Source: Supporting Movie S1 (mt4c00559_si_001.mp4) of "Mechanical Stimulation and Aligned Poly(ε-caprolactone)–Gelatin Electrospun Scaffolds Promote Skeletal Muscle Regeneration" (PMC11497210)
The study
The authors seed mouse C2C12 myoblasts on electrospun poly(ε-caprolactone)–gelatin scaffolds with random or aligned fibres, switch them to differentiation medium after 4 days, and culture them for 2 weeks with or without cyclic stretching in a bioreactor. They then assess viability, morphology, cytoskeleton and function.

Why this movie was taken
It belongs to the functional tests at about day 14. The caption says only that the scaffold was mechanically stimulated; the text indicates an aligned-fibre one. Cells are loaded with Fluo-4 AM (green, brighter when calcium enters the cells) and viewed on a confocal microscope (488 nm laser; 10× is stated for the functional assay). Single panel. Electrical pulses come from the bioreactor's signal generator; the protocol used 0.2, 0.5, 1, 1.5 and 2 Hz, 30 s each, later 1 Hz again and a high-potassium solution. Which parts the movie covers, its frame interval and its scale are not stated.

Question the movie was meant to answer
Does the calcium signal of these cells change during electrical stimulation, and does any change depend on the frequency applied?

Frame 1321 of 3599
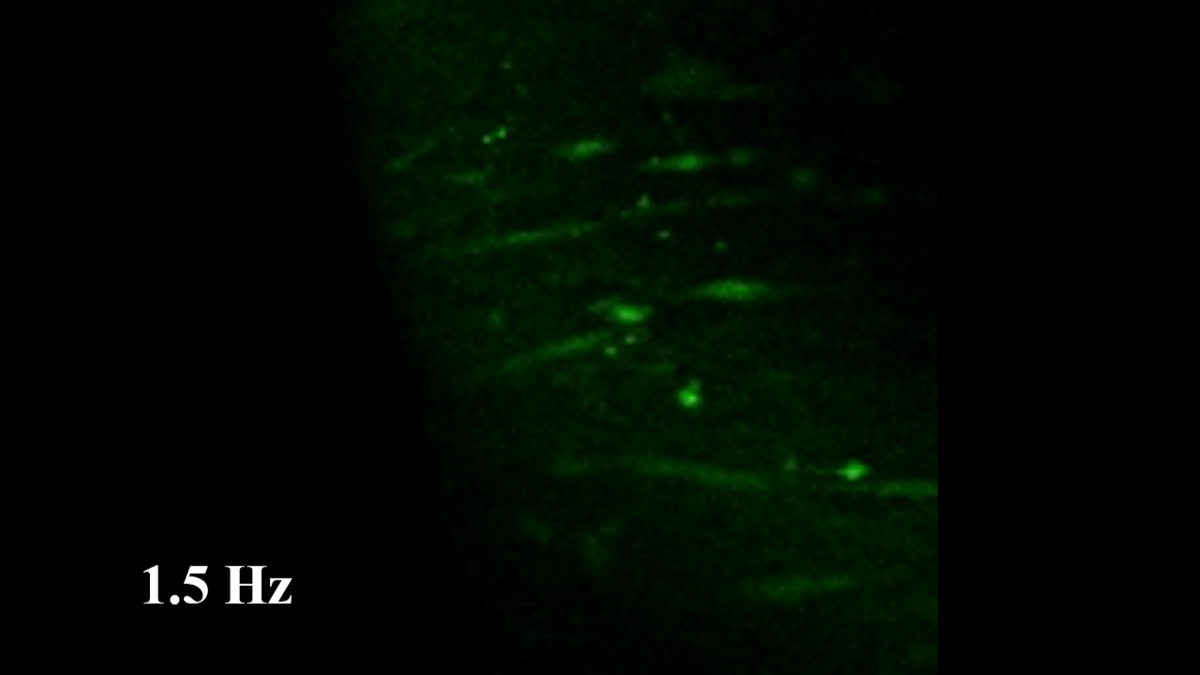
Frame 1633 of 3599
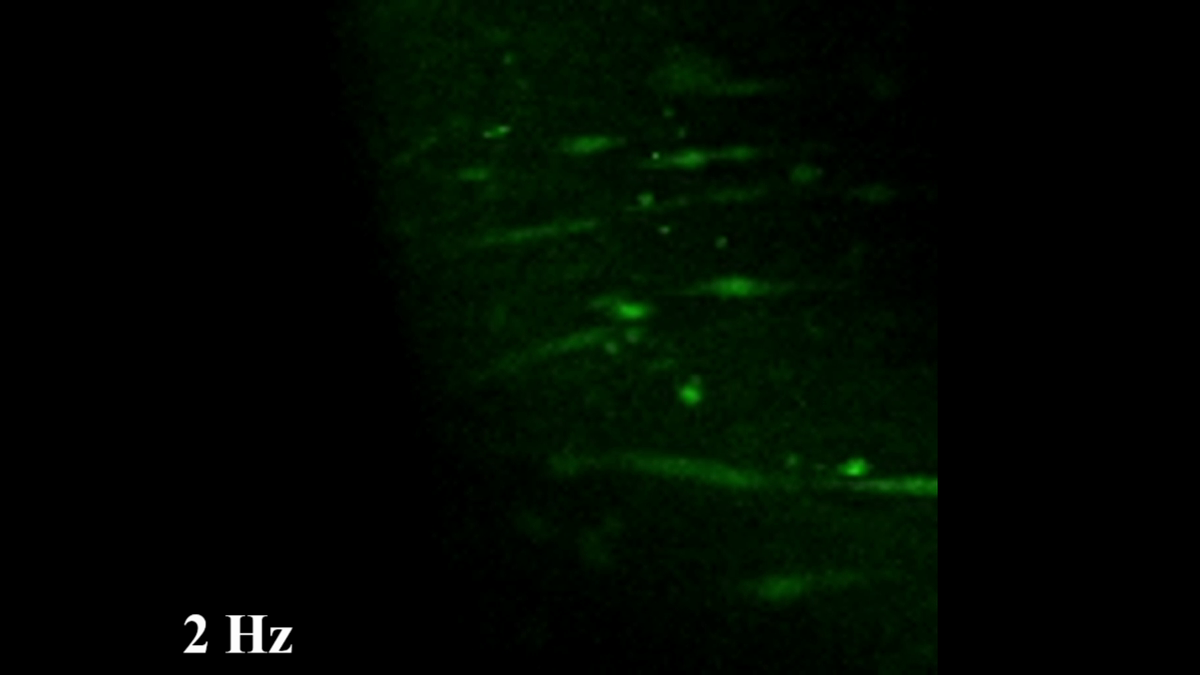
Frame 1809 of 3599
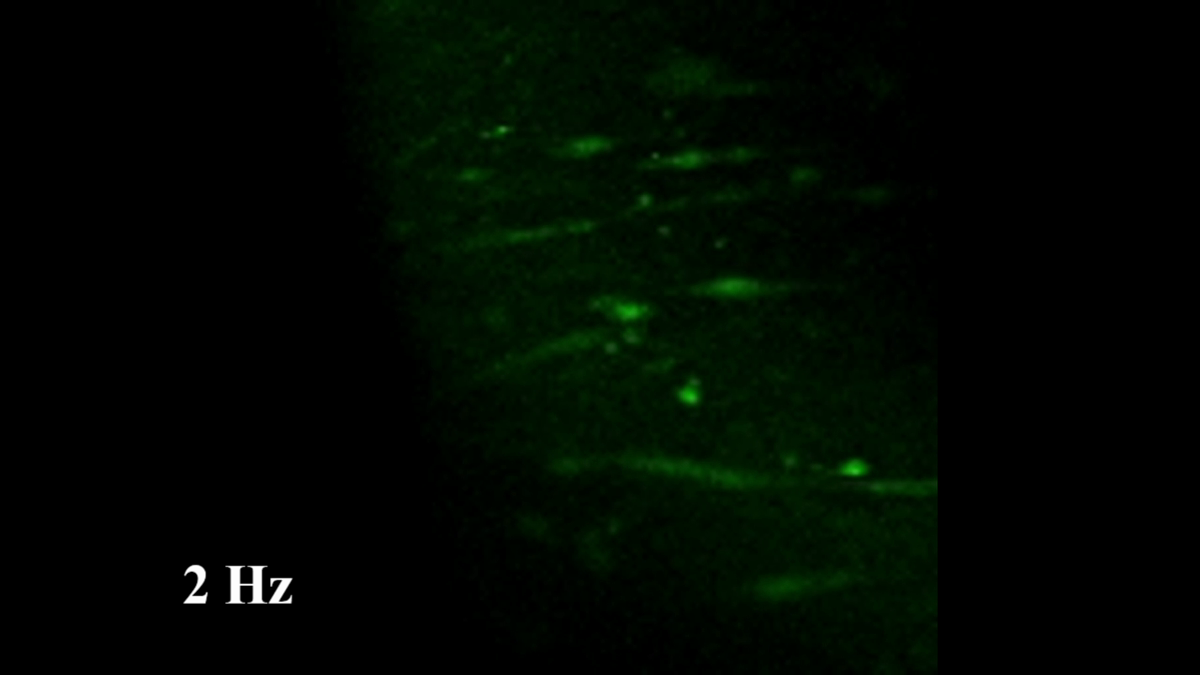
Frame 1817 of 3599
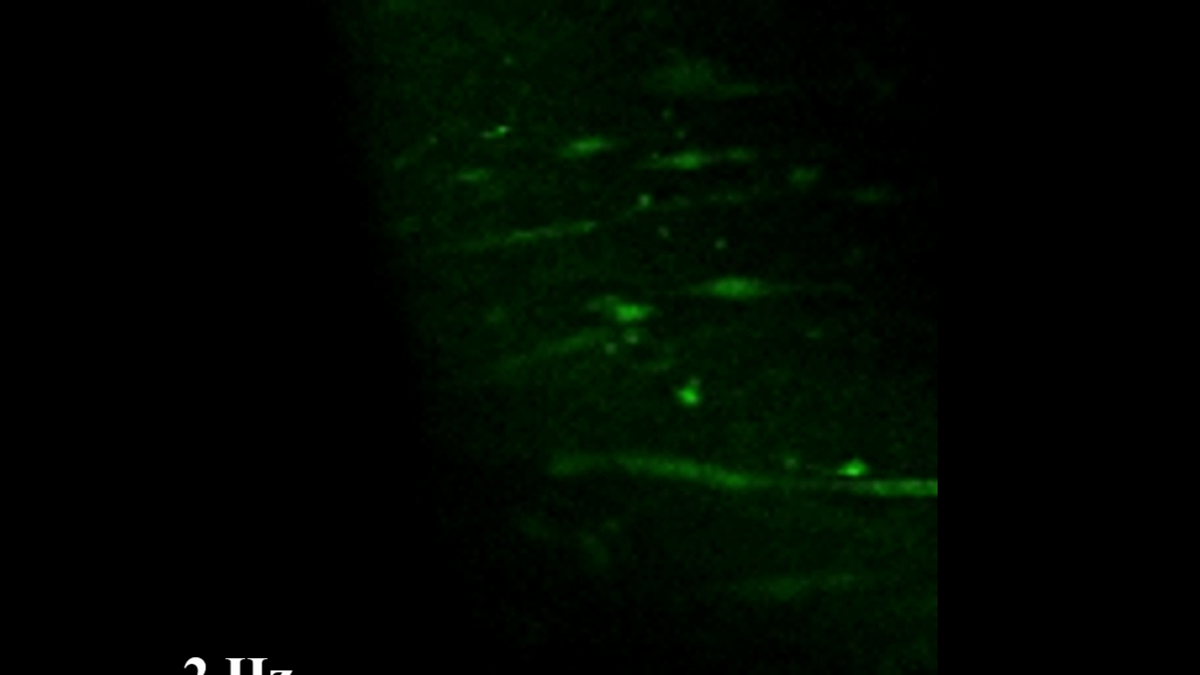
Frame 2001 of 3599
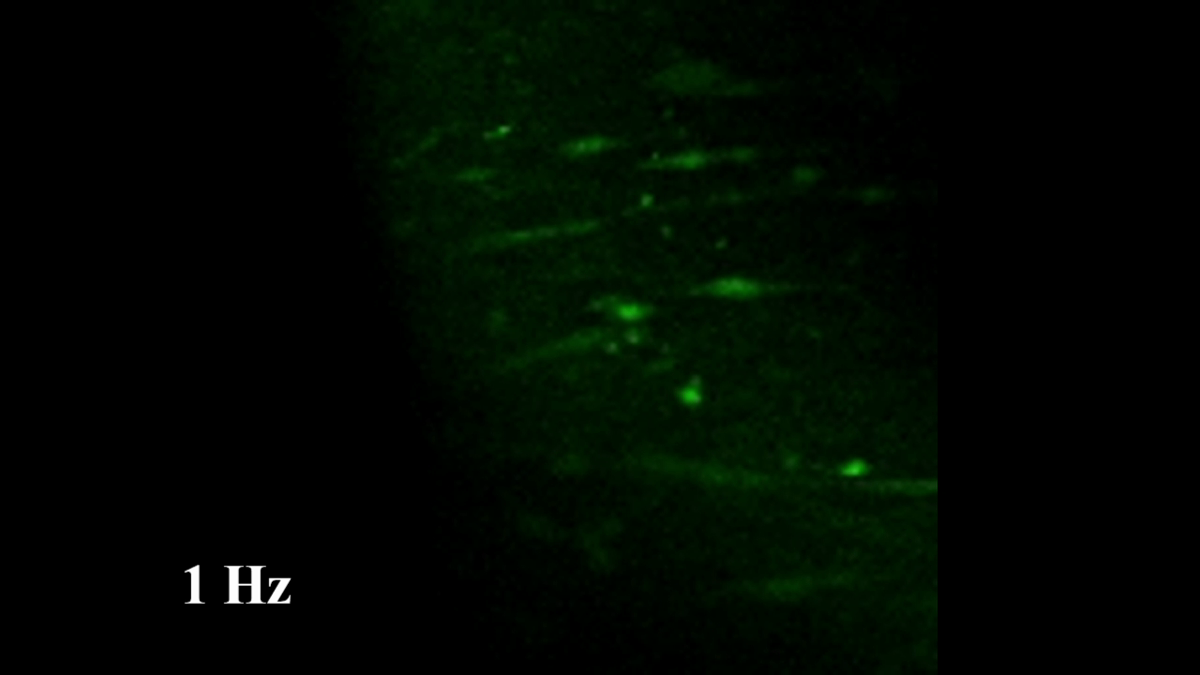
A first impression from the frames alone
One muscle structure drops out abruptly during fast trains, sooner at 2 Hz than at 1.5 Hz, while neighbours keep responding. Seen: the continuation follows 0.2 and 0.5 Hz, then falls silent about 23 s into the 1.5 Hz block. It answers strongly again at the 2 Hz onset after rest, then falls to near rest after about 13 s with only brief flashes (frame 1643 bright, 1745 dim). Known: sustained pacing can inactivate sodium channels or raise potassium near the membrane until action potentials fail, which is all-or-none, whereas store depletion is usually graded. Inference: a rate-dependent, reversible loss of excitability in one cell or cell segment. If the continuation and the lower strip are one myotube, this would be local conduction block; if they are separate cells, it shows different fatigue thresholds in neighbours. Sampling phase could contribute to the 2 Hz case. It is less likely to explain the 1.5 Hz case, where alternate images meet two phases and neighbours keep flashing.

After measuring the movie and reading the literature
A myotube abruptly drops out of paced calcium responses
During electrical pacing, one of nine muscle-cell structures that flashed in step stopped flashing in a single step late in the 1.5 Hz train and dimmed within about 3 seconds midway through the 2 Hz train, but images taken about once per second cannot show whether every pulse failed, the 2 Hz drop could be a sampling effect, and the paper already plots what looks like that event.

First, the limits. The claim needs imaging faster than the pulses, repeated trains in random order and proof of cell boundaries; none is available. The decoded movie holds about one image per second, judged from flash spacing in the slow trains. A simulation in which the cell answers every pulse but the sampling point slips by 6.5 ms per second fits the 2 Hz drop as well as a true step does.

Within those limits the observation is real. Of nine structures flashing at 1.5 Hz, one, at the right edge of the field, loses its flashes completely; the other eight keep between 0.42 and 1.30 of theirs. It flashes at steady height for about 22 s and then stops in one step after frame 1399 (10.2, then -1.2). The faint calcium left between flashes disappears too (42.8 to 39.3, rest 39.2). The upper spindle keeps flashing in the same images, and sampling slip would have made the in-between images brighten, which they do not. So a change in the cell's response is likely. It may not be total: a cell answering only every third pulse could, at one of three timings, look silent.

In the 2 Hz train the same structure glows for about 13 s, falls to rest over three images, returns briefly four times and is nearly full in the last image of the train. Focus does not explain it: a nearby bright spot changes by about 9%. Sampling slip might, though it misses the brief returns and needs a faster calcium decay than the 1.5 Hz record suggests.

Two parts of the reader's account need narrowing. The adjoining lower strip is not unaffected: all three of its patches drop in the same image at 1.5 Hz, and it steps down again at 2 Hz. That favours a connected or shared cause over separate fatigue thresholds. And 'sooner at 2 Hz' compares one train of each in fixed order, so accumulated fatigue serves equally well. The ion-channel mechanism is untested.

The paper says only that responses at 2 Hz were less evident. Figure 7e nevertheless shows a blue trace with the same plateau, drop and final spike, and a grey trace matching the lower strip; the match is mine. Sudden failure of action potentials and calcium transients is known in adult fibres (PMC8730720; also PMC7325937), and C2C12 myotubes show summing transients above 1 Hz (PMC5593883). What is left is one cultured-myotube example at a low rate.

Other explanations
1) Sampling-phase slip. 2 Hz: about 40%. It reproduces plateau, 3-image drop and dark trough, and would explain the simultaneous fall and slow rise of the lower strip and a plateau over twice the 1.5 Hz flash height. Against: needs a 0.1-0.15 s decay whereas the 1.5 Hz residual gives about 0.25 s; misses returns at 1729 and 1795-1813 (fit at or below 0.05, seen 0.19-0.30) and the near-full last image (not in the fitted span). The growing swings of the black trace in the first 1 Hz block of Fig 7e may themselves be such a beat (inference). 1.5 Hz: about 5%, see above.
2) Fewer pulses answered, not silence. At 1.5 Hz 2:1 and 4:1 capture would still show flashes; 3:1 would be visible at two of its three offsets but almost invisible at the third, so complete silence is not proven. At 2 Hz, 2:1 capture with answers between images is possible (about 15%).
3) Focus or position artefact: under 5%. Spot and resting contrast kept; position recovers while signal stays low; no jump at 1399.
4) Rising threshold with marginal pulses: fits intermittent returns and the weakening of strip2; pulse amplitude was not found; not separable from the best explanation.
5) Store depletion or bleaching: under 5%. Full-height flashes to the stop, strong 2 Hz onset.

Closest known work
Nearest: PMC8730720 (opened, passages): adult mouse fibres; with raised potassium, action potential failure is all-or-none in some fibres and continuous in others, calcium transients fail with it, and declining potentials with conduction failure during prolonged repetitive stimulation are cited. Same: abrupt loss of calcium response, possible failed propagation. Differs: imposed potassium, adult fibres, voltage recorded. 
PMC7325937 (opened, passages): prolonged firing (15-30 Hz trains) raises membrane conductance and causes reversible excitation and propagation failure; adult fibres, no calcium imaging seen in the passages.
PMC5593883 (opened, passages): C2C12 paced optically at 1, 3, 5 Hz; equal transients at 1 Hz, summation at higher rates; no dropout in the passages read.
PMC3534077 (opened, passages): C2C12 at 1 Hz, calcium in step with pulses, about 80% of myotubes contract, contraction lasts for hours.
PMC4650824 (opened, passages): C2C12 rest at about -21 to -60 mV, so immature excitability.
Left as new: only a single cultured-myotube example at 1.5 Hz, below the rates in those adult studies.

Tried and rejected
Rejected: focus loss/drift; stimulator stop and parity slip at 1.5 Hz; depletion or bleaching. Not rejected: sampling slip at 2 Hz and one offset of 3:1 capture at 1.5 Hz. My first draft said 3:1 was excluded at 1.5 Hz; the simulation showed that is wrong for one offset. Frames between kept ones are unavailable. Noise correlation of adjacent kept images is low (0.08), so they are not generally duplicates. The second 1 Hz block is no test: even the upper spindle barely shows there. Scan rate and direction are unknown, so phase differences between rows were not modelled.

